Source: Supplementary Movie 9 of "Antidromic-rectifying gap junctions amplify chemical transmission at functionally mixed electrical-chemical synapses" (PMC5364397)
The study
The authors combine electrophysiology, genetics and behaviour in C. elegans to study the chemical synapses and gap junctions between the AVA command interneurons and the A-type motor neurons of the backward locomotion circuit, and what each contributes to the escape response.

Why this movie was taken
It is one of a set showing single worms of different genotypes touched on the nose. This worm has RNAi knockdown of unc-7, an innexin (gap junction protein) gene, only in AVA. In the assay, L4-stage hermaphrodite-strain worms are touched on the head with a platinum wire and the dorsoventral tail swings made during backward movement are counted by eye. Single panel, greyscale transmitted light, no fluorescence shown. No clock or scale bar is printed; frame interval and magnification are not stated. That this worm is L4 is assumed from the methods.

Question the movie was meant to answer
How does a worm with unc-7 knocked down in AVA move before and after a touch to the nose?

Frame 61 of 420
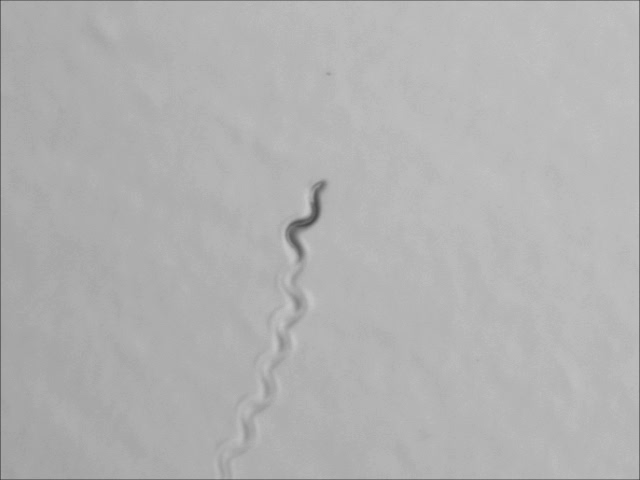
This worm is most likely crawling forward, undisturbed, with its backward circuit not yet called on. The body carries about one full wave and lies at the end of a wavy groove in the agar, with unmarked agar ahead of the far tip. That makes the far, paler tip probably the head, and the track a record of recent travel. The track's fairly even bends suggest that alternating dorsal and ventral muscle contraction has been propagating well; one frame cannot show speed.

From other work, B-type motor neurons drive forward crawling, in which bends travel from head to tail. Nose touch excites sensory neurons, mainly ASH, which recruit the AVA command interneurons [PMC2729924]. AVA then drives the A-type motor neurons, bends run from tail to head, and the worm backs away. AVA excites A-type neurons through cholinergic synapses. The two are also joined by gap junctions, with UNC-7 on the AVA side and UNC-9 on the motor neuron side, and in paired recordings current passes through these only from the motor neurons back to AVA [PMC10374624].

Here unc-7 is knocked down only in AVA, which should weaken that electrical coupling while leaving AVA's chemical synapses in place. The touch will test how strongly the worm can still reverse. No wire is in view, so this is the pre-touch baseline, with no sign of gross forward uncoordination.

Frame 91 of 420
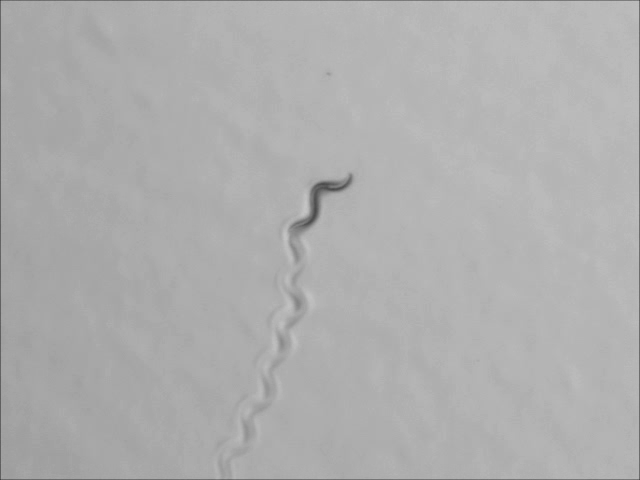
The worm is crawling forward, which confirms that the paler leading tip is the head. It has advanced by roughly a third of a body length. The head pushes onto unmarked agar while the tail draws up out of the groove, and each bend stays nearly fixed on the agar as the body slides through it. Relative to the body, the bends are therefore moving from head to tail, as expected when B-type motor neurons pass the wave backward, probably helped by each segment sensing the bend ahead of it.

The head first swings sharply to one side of the old track, straightens as it extends, then curls the other way. Head motor neurons and neck muscles are probably alternating dorsal and ventral flexion to start the next wave, with the large first swing steering the worm onto a new heading.

No wire is visible and no reversal occurs. Forward propagation looks intact despite the AVA unc-7 knockdown, but the backward circuit remains untested.

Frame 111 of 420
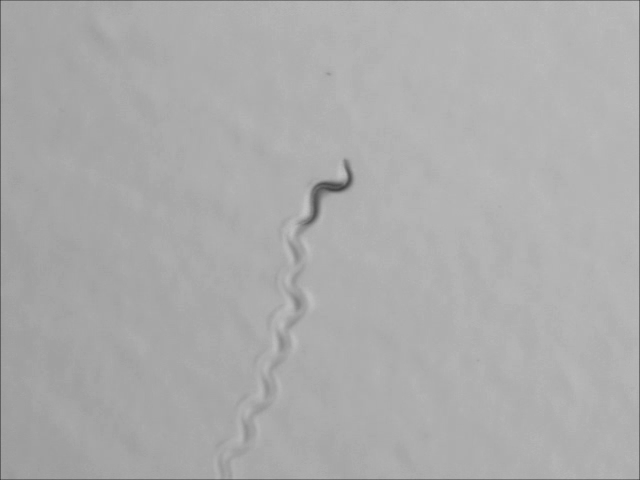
The worm is still crawling forward, and the head bend that was just starting at the last note has become a neck bend. The nose first curls more tightly toward that side, then extends past the curve and straightens. The sharp bend stays almost fixed on the agar while the tail draws out of the groove by roughly a seventh of a body length. Relative to the body, the bend has therefore moved tailward, probably as head motor neurons hand the flexion on to the B-type neurons and the muscles behind them. The straightened nose suggests that contraction on the inner side is easing there, though a swing to the opposite side is not yet clear.

This flexion points the head back roughly along the original course, so the earlier suggestion of steering onto a new heading now looks weaker; one deep undulation could explain it.

There is still no wire or backing, so the AVA knockdown remains untested.

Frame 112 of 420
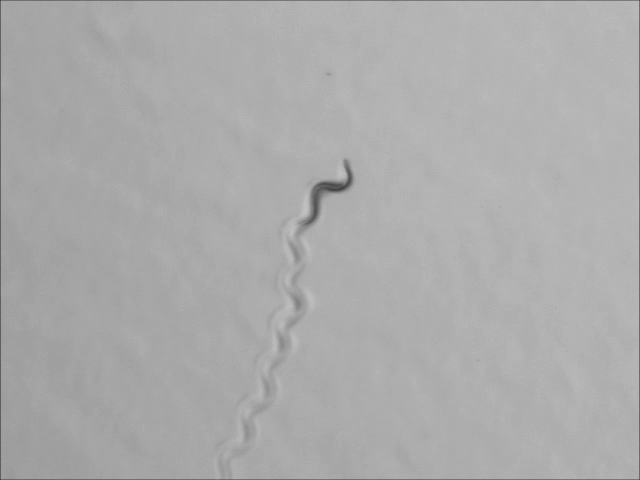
The worm shows no change, but this is not a new look at it: the file holds the same picture in both frames, so the head, the sharp neck bend and the tail at the end of the groove necessarily stay where they were. Nothing here bears on whether the worm has paused or its motor circuit has switched state.

The neck bend in this picture fits muscle on its inner side still being contracted as the forward wave passes, though posture alone cannot separate active contraction from a body simply resting in its groove. No wire has reached the nose and the tail has not been pushed back into its track, so nothing yet shows AVA recruiting the A-type motor neurons, and the effect of the unc-7 knockdown on backing remains untested.

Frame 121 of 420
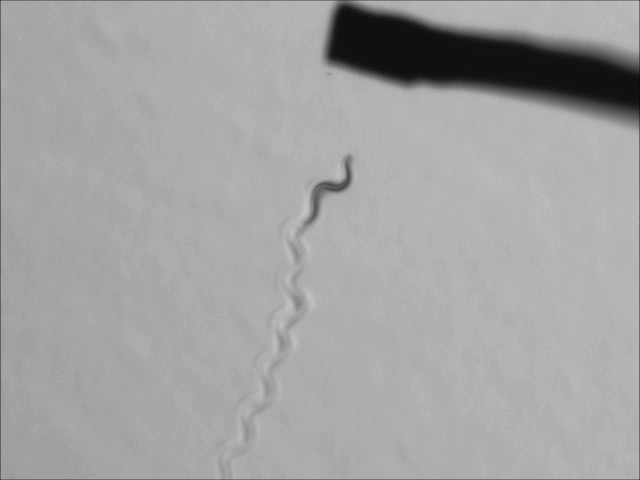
The worm is still in its forward state and has not yet been touched. The platinum wire has now entered ahead of it, but its tip remains most of a body length from the nose, so the touch receptors of ASH and the other nose-touch neurons should not have been mechanically stimulated.

The head makes the only clear change. The nose extends slightly and its tip now tilts to the side opposite the neck bend, the counter-swing that was not yet clear earlier. Head motor neurons are probably switching contraction to the opposing muscles to start the next half-wave. The neck bend stays almost fixed on the agar and the body creeps forward only slightly, so slow forward propagation probably continues.

The tail is not pushed back into the groove, and no reversal has begun. Nothing yet indicates that AVA is driving the A-type motor neurons, so the unc-7 knockdown is still untested.

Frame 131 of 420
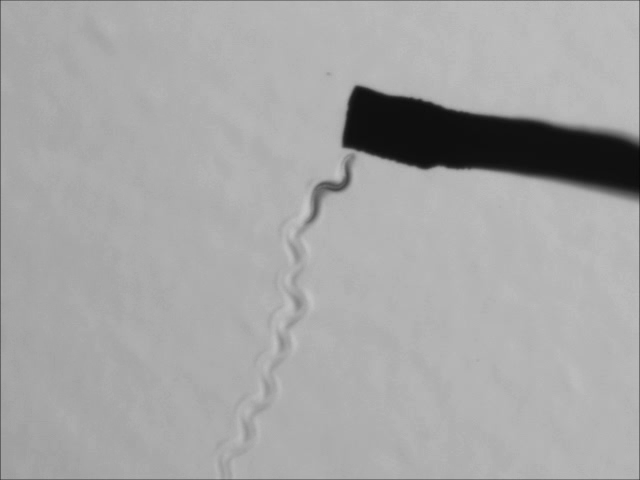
The worm reaches the moment of the nose touch but is not yet backing. The wire has come down to the agar beside the head, and the nose lies at its edge, in contact or within about a body width of it; a single view from above cannot settle which. If it is touching, force on the nose should be opening mechanosensitive channels in ASH and neighbouring nose-touch neurons, which in other work excite AVA.

The nose leans further in the counter-swing that had just begun, so head motor neurons are probably still alternating flexion; a push from the wire looks less likely, since the nose leans toward it. The neck bend and tail hardly move, so forward crawling has slowed or briefly paused, probably before any AVA effect.

No segment has slid back into the groove. This cannot yet be called a failed escape from the unc-7 knockdown, because contact may be only just starting.

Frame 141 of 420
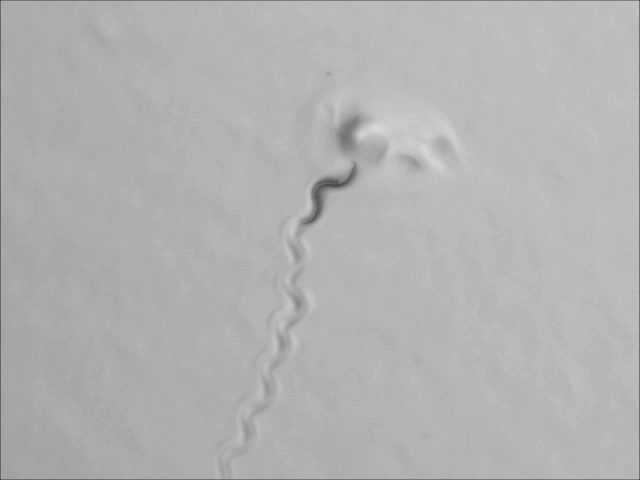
The worm is probably starting to switch from forward crawling to backing. The nose has pulled back by roughly a tenth of a body length and the head bend has opened. The rear half, nearly straight before, has taken on a clear bend, with the tail tip angled toward the side of the groove. New curvature near the tail together with a withdrawn nose fits A-type motor neurons beginning a tail-to-head wave under AVA drive. That drive probably comes through AVA's cholinergic synapses, which the unc-7 knockdown should spare.

The wire has been lifted, leaving a dent in the agar whose edge reaches the nose. The nose was therefore probably stimulated, by contact or by the deforming agar, though contact itself remains unproven. The retraction could also be local head withdrawal, or the agar shifting as the wire came away.

The tail has not clearly slid back along the groove, so sustained backing is not yet shown, nor is the strength of the escape.

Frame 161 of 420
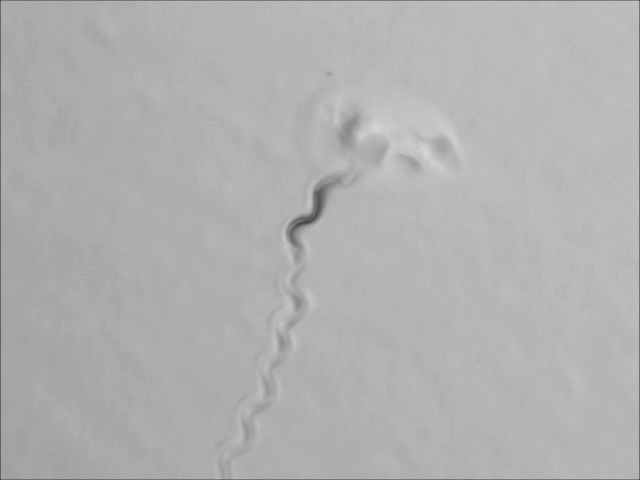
The worm is now backing, so the touch has recruited its backward circuit despite the unc-7 knockdown in AVA. The tail has re-entered the old groove and passed around its next bend, while the nose has withdrawn by a similar distance, roughly a third of a body length, leaving a fresh track behind it. This whole-body retreat makes local head withdrawal or shifting agar an unlikely explanation for the earlier retraction. It is also brisk: the undisturbed forward crawl took about half as long again to cover the same distance.

The mid-body bend stays nearly fixed on the agar while the body slides tail-first through it, so bends now travel from tail to head relative to the body. A-type motor neurons are probably driving this wave, with AVA exciting them through its cholinergic synapses. The groove may also guide the tail mechanically.

The tail has made only about one bend so far. The knockdown has not blocked reversal onset, but how long backing lasts remains open.

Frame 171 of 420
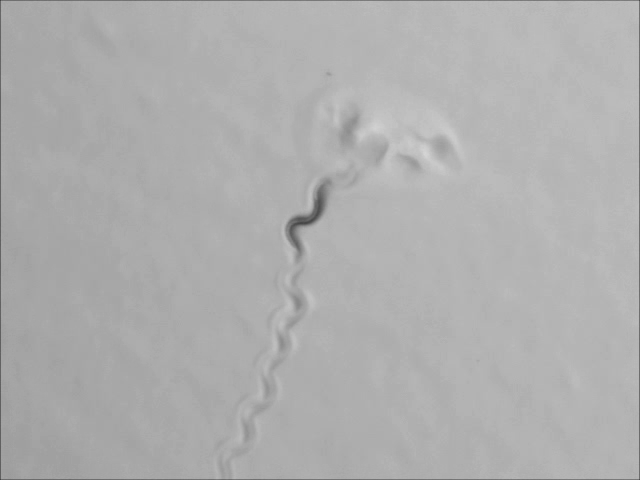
The worm is still backing, so AVA and the A-type motor neurons are probably still active and the response has outlasted its onset. The nose has withdrawn by roughly another tenth of a body length, vacating the fresh track beside the dent, and the tail has slid a similar distance down the groove. The main mid-body bend again stays nearly fixed on the agar, so relative to the body it keeps moving toward the head. The bend that held the head has largely run off the nose, leaving the head almost straight.

The tail end is straight and points into the next bend of the groove, but it has not clearly completed another swing; its pale tip is hard to separate from the track. The retreat has slowed from its early burst to about the pace of the undisturbed forward crawl. Drive from AVA may already be easing after a strong first excitation. That would fit the unc-7 knockdown, but early slowing could equally be a normal decline after touch.

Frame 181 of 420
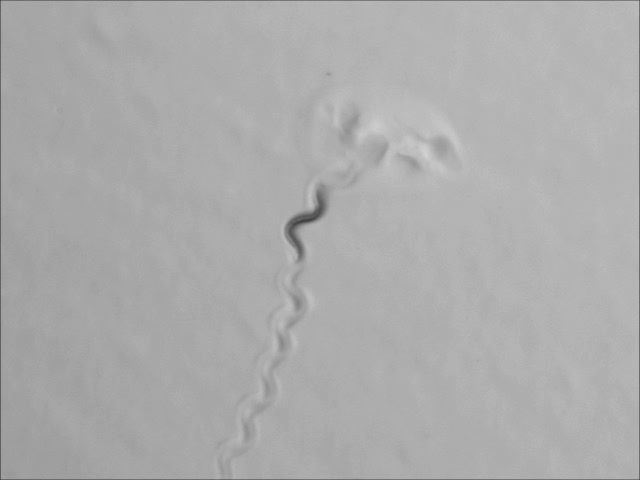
The worm keeps backing at nearly the same pace, so AVA and the A-type motor neurons are probably still driving tail-first travel. The nose has withdrawn by roughly another tenth of a body length and the tail end has slid a slightly smaller distance down the groove, to the mouth of its next bend. The two bends in the body stay nearly fixed on the agar, so relative to the body they continue toward the head. The tail has not yet completed another clear swing.

The head makes the other change: it has begun to flex again, with the nose tilting away from the fresh track. Head motor neurons and muscles are probably shifting contraction between dorsal and ventral sides while the rest of the body retreats.

Backing is slower than in its first burst but is not failing. AVA's chemical synapses can therefore probably sustain a moderate reversal after unc-7 knockdown. One worm cannot show whether the loss of coupling has reduced it.

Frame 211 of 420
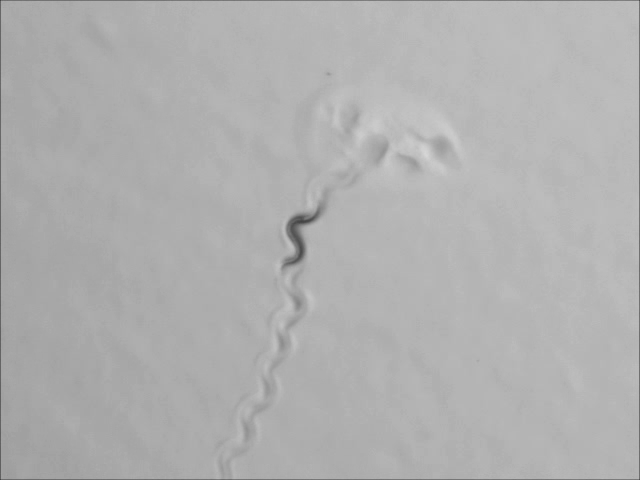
The worm is still backing, slowly, and has now made a further tail swing, so A-type motor neurons are probably still launching tail-to-head bends under AVA drive. The reversal is losing speed without stopping.

The tail tip hooks to the side first, then the whole rear curves into a clear bend along the old groove. The nose and tail retreat by a little under a fifth of a body length in all, most of it early in the interval. The main bend stays nearly fixed on the agar and so sits closer to the head along the body, while the new tail bend forms behind it. Alternating dorsal and ventral contraction therefore still propagates in the backward direction.

The pace is now well below that of the first burst after the touch. One possibility is that active A-type neurons normally feed current back into AVA through the UNC-7/UNC-9 junctions and help keep it depolarized, so that the knockdown lets the response run down sooner. That is a guess; normal decline after a touch, or groove resistance, could explain it too.

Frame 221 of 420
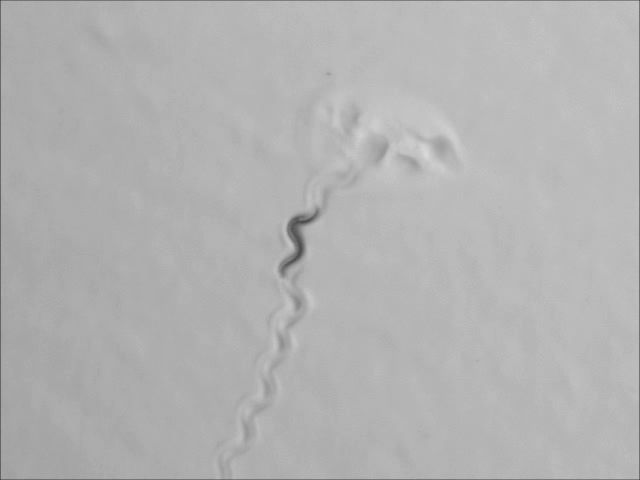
The worm is still backing slowly, and A-type motor neurons near the tail are probably starting the next half-wave. The nose withdraws by a little under a tenth of a body length, and the tail slides a similar distance along the old groove. Matching displacement at both ends shows true backward travel, not a head withdrawal.

The rear bend from the last note opens and stays nearly fixed on the agar as the body slides back through it. The tail tip now turns the opposite way, into the groove's next curve. Muscle contraction is probably switching sides there, although the groove could be bending a passive tail. This is the start of a counter-swing, not a completed one.

Tail-to-head propagation therefore persists well after the touch, so the unc-7 knockdown in AVA has not ended the reversal. Its slow pace fits weakened AVA drive, but does not establish it.

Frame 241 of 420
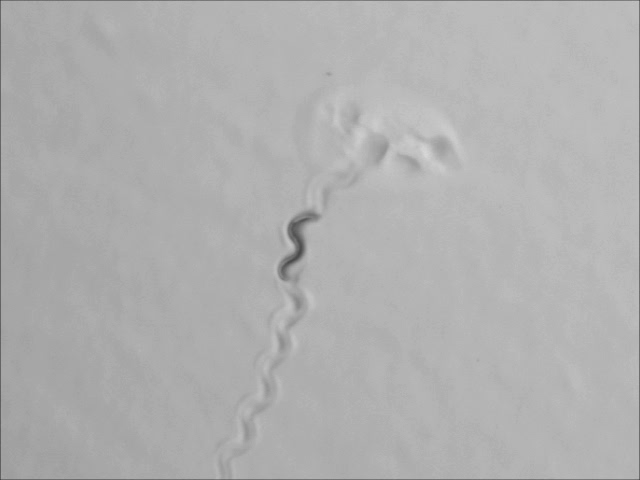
The worm's retreat comes almost to a stop after one last tail movement, so drive from AVA to the A-type motor neurons is probably running out. In the first half of the interval the tail slides back by about a twentieth of a body length and hooks around into the groove's next curve. This strengthens the case for the counter-swing that was only starting at the last note, although the groove may still help bend the tail. In the second half the tail and the two bends ahead of it hold still on the agar.

As the body stops, the head flexes: the nose, which tilted toward the vacated track, swings to the opposite side and the neck arches over. Head motor neurons have probably switched contraction between the dorsal and ventral muscles. The nose shifts mostly sideways, so this is not further backing, and with the tail not drawn forward, forward crawling has not resumed.

The stop fits weaker AVA drive after unc-7 knockdown, or a normal end to the reversal.

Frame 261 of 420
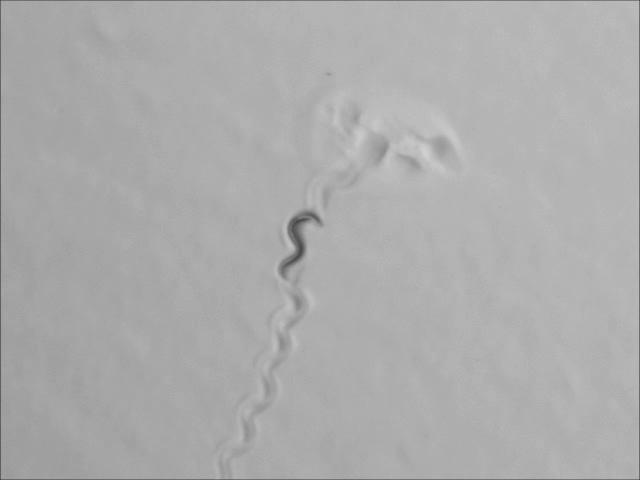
The worm has probably ended its reversal and is starting to crawl forward, so AVA drive to the A-type motor neurons has likely fallen enough for the B-type forward circuit to take over. In the first half of the interval the body barely moves and only the nose dips further over. The nose then extends by roughly a tenth of a body length and curls further around the neck arch. At the other end, the tail's hook shrinks as its tip is drawn slightly toward the head, while the mid-body bends stay nearly fixed on the agar. Advance at both ends fits forward sliding better than head flexion alone, though the tail shift is small and could partly be relaxation of its last backward bend.

The nose now points away from the vacated track. Head motor neurons are probably sustaining contraction on the inner side of the arch, which may steer the worm onto a new heading; a deep turn is not yet shown.

If forward travel continues, the reversal lasted only a few tail swings. That fits weaker coupling between AVA and the A-type neurons, but an ordinary short reversal remains possible.

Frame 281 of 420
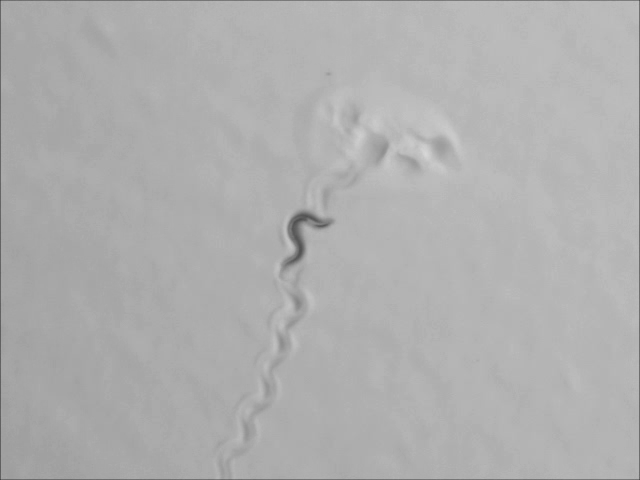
The worm is now crawling forward again, which supports the earlier suggestion that its reversal had ended. B-type motor neurons are probably driving the body while AVA drive to the A-type neurons has fallen. The nose advances by roughly a seventh of a body length onto unmarked agar, and the tail is drawn headward by a similar or slightly smaller distance, its hook largely straightening. The neck arch and mid-body bend stay nearly fixed on the agar, so relative to the body they now travel tailward. This joint advance makes simple relaxation of the last backward bend unlikely.

The nose first straightens out of the arch, then tips the opposite way, probably as head motor neurons switch contraction to the opposing muscles for the next half-wave. The head has left the vacated track at a clear angle, but one deep undulation could still explain this; no tight omega-like turn has formed.

The knockdown worm therefore backed for only a few tail swings, fast at first and then slowly. That fits weakened coupling between AVA and the A-type neurons but needs a control for comparison.

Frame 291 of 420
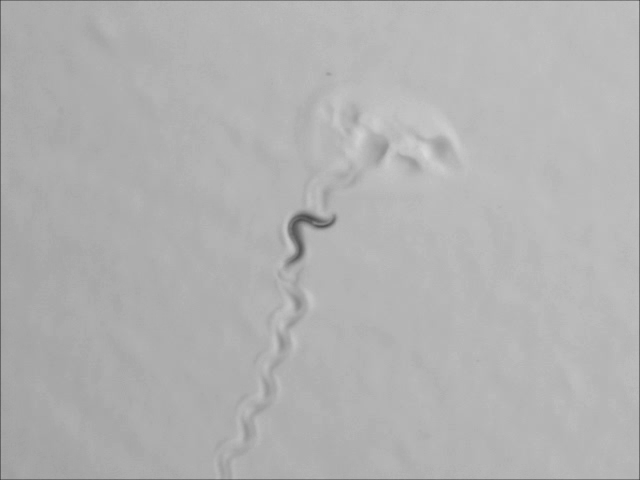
The worm keeps crawling forward, and its head has now made the counter-swing that was only a tilt at the last note. The nose curls clearly to the side opposite the neck arch, back toward the vacated track, probably as head motor neurons contract the opposing neck muscles to start the next half-wave. The tail is drawn headward by a little under a tenth of a body length, leaving its last groove bend empty, while the arch and mid-body bend stay nearly fixed on the agar. Bends therefore still pass tailward along the body, as expected under B-type drive.

This swing favours an ordinary deep undulation over a committed turn, though the head still lies at an angle to its old course. The pace is similar to the previous interval, and no second reversal begins. AVA drive to the A-type neurons has probably stayed low, so the response to this touch appears to be over.

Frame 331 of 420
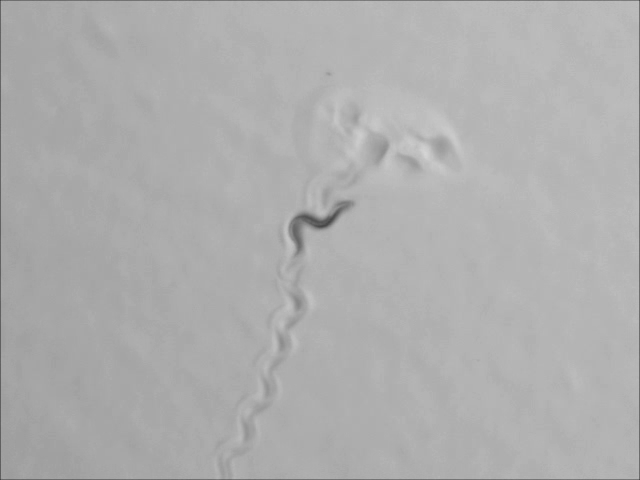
The worm continues crawling forward, probably with B-type motor neurons active and AVA drive to the A-type neurons low. The nose advances by roughly a fifth of a body length, and the tail is drawn headward out of the groove by a somewhat smaller distance. The arch and the counter-swing bend ahead of it stay nearly fixed on the agar, so the bend that had just formed at the head has become a neck bend as the wave passes tailward.

The nose tip tilts to the opposite side, briefly curls back toward the vacated track, then tilts away again. Head motor neurons are probably adding small, fast flexions to the start of the next half-wave.

The advance is slow, at roughly half to two thirds of the pace before the touch, so forward drive may not yet have fully recovered. No second reversal begins, which supports the view that this touch response is over.

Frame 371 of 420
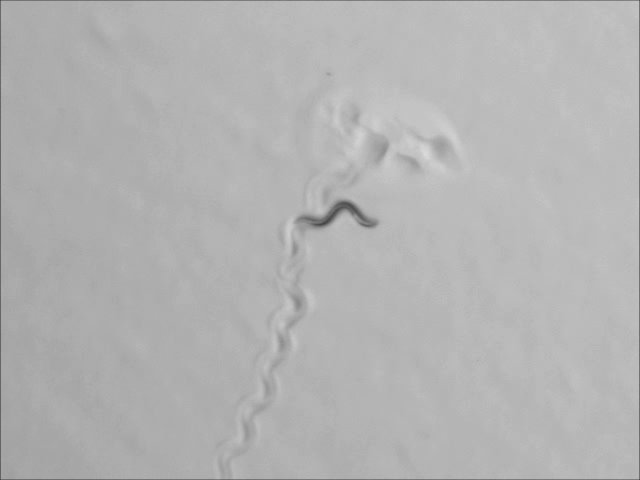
The worm has settled into forward crawling on a new heading, so B-type motor neurons are probably driving the body while AVA and the A-type neurons stay quiet. The nose advances by roughly a third of a body length over unmarked agar, faster than in the last interval, and the tail is pulled around the old neck arch and out of the groove by a similar distance. The bends again stay nearly fixed on the agar, so they pass tailward along the body.

The nose curls sharply away from the vacated track, extends, then begins tipping the opposite way, as head motor neurons probably alternate dorsal and ventral contraction. My earlier preference for a simple deep undulation now looks wrong: nearly the whole body lies at a steep angle to its old course. The arch at the end of backing therefore redirected the worm, without a visible omega turn. The knockdown worm could reverse briefly, reorient and resume forward crawling.

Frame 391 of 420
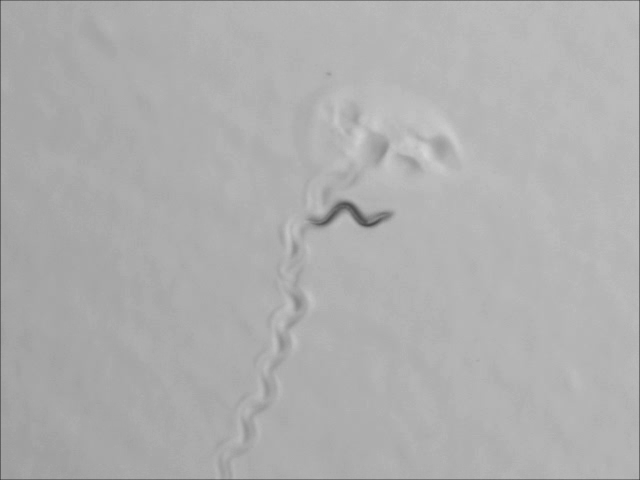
The worm keeps crawling forward, now with almost its entire body out of the old groove, so B-type motor neurons are probably still passing bends tailward while AVA and the A-type neurons stay quiet. The nose advances by roughly a fifth of a body length and the tail by a little less. The mid-body arch and the bend ahead of it stay nearly fixed on the agar, so both now sit further back along the body.

The nose first completes the counter-swing that was only starting at the last note, curling tightly toward the side of the wire dent. It then extends and straightens, with its tip just beginning to level off. Head motor neurons are probably releasing contraction on the inner side of that curl before the next half-wave.

The counter-swing does not carry the body back to its old course, which supports a lasting reorientation. Forward bending remains well formed after the touch, so the AVA unc-7 knockdown has left no obvious forward defect in this worm.

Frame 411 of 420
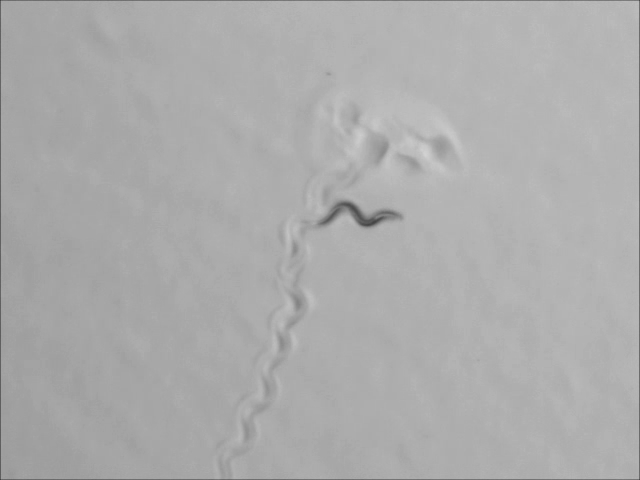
The worm is still crawling forward on its new heading, with head motor neurons probably switching contraction to the opposing neck muscles to start another half-wave. The nose, which was only levelling off, first hooks over away from the wire dent, then extends onto unmarked agar with its tip still tilted that way. Nose and tail each advance by roughly a tenth of a body length. The tail slides out of the rearmost bend while the bends ahead stay nearly fixed on the agar, so they keep passing tailward, as expected under B-type drive.

The advance is about half that of the previous interval. The worm has varied as much within its earlier forward crawling, so this probably reflects ordinary variation in pace rather than a change of motor state.

No second reversal begins, so AVA drive to the A-type neurons has probably stayed low. This knockdown worm reversed briefly and then resumed coordinated forward crawling; whether losing AVA's UNC-7 shortened or slowed that reversal still requires control worms.

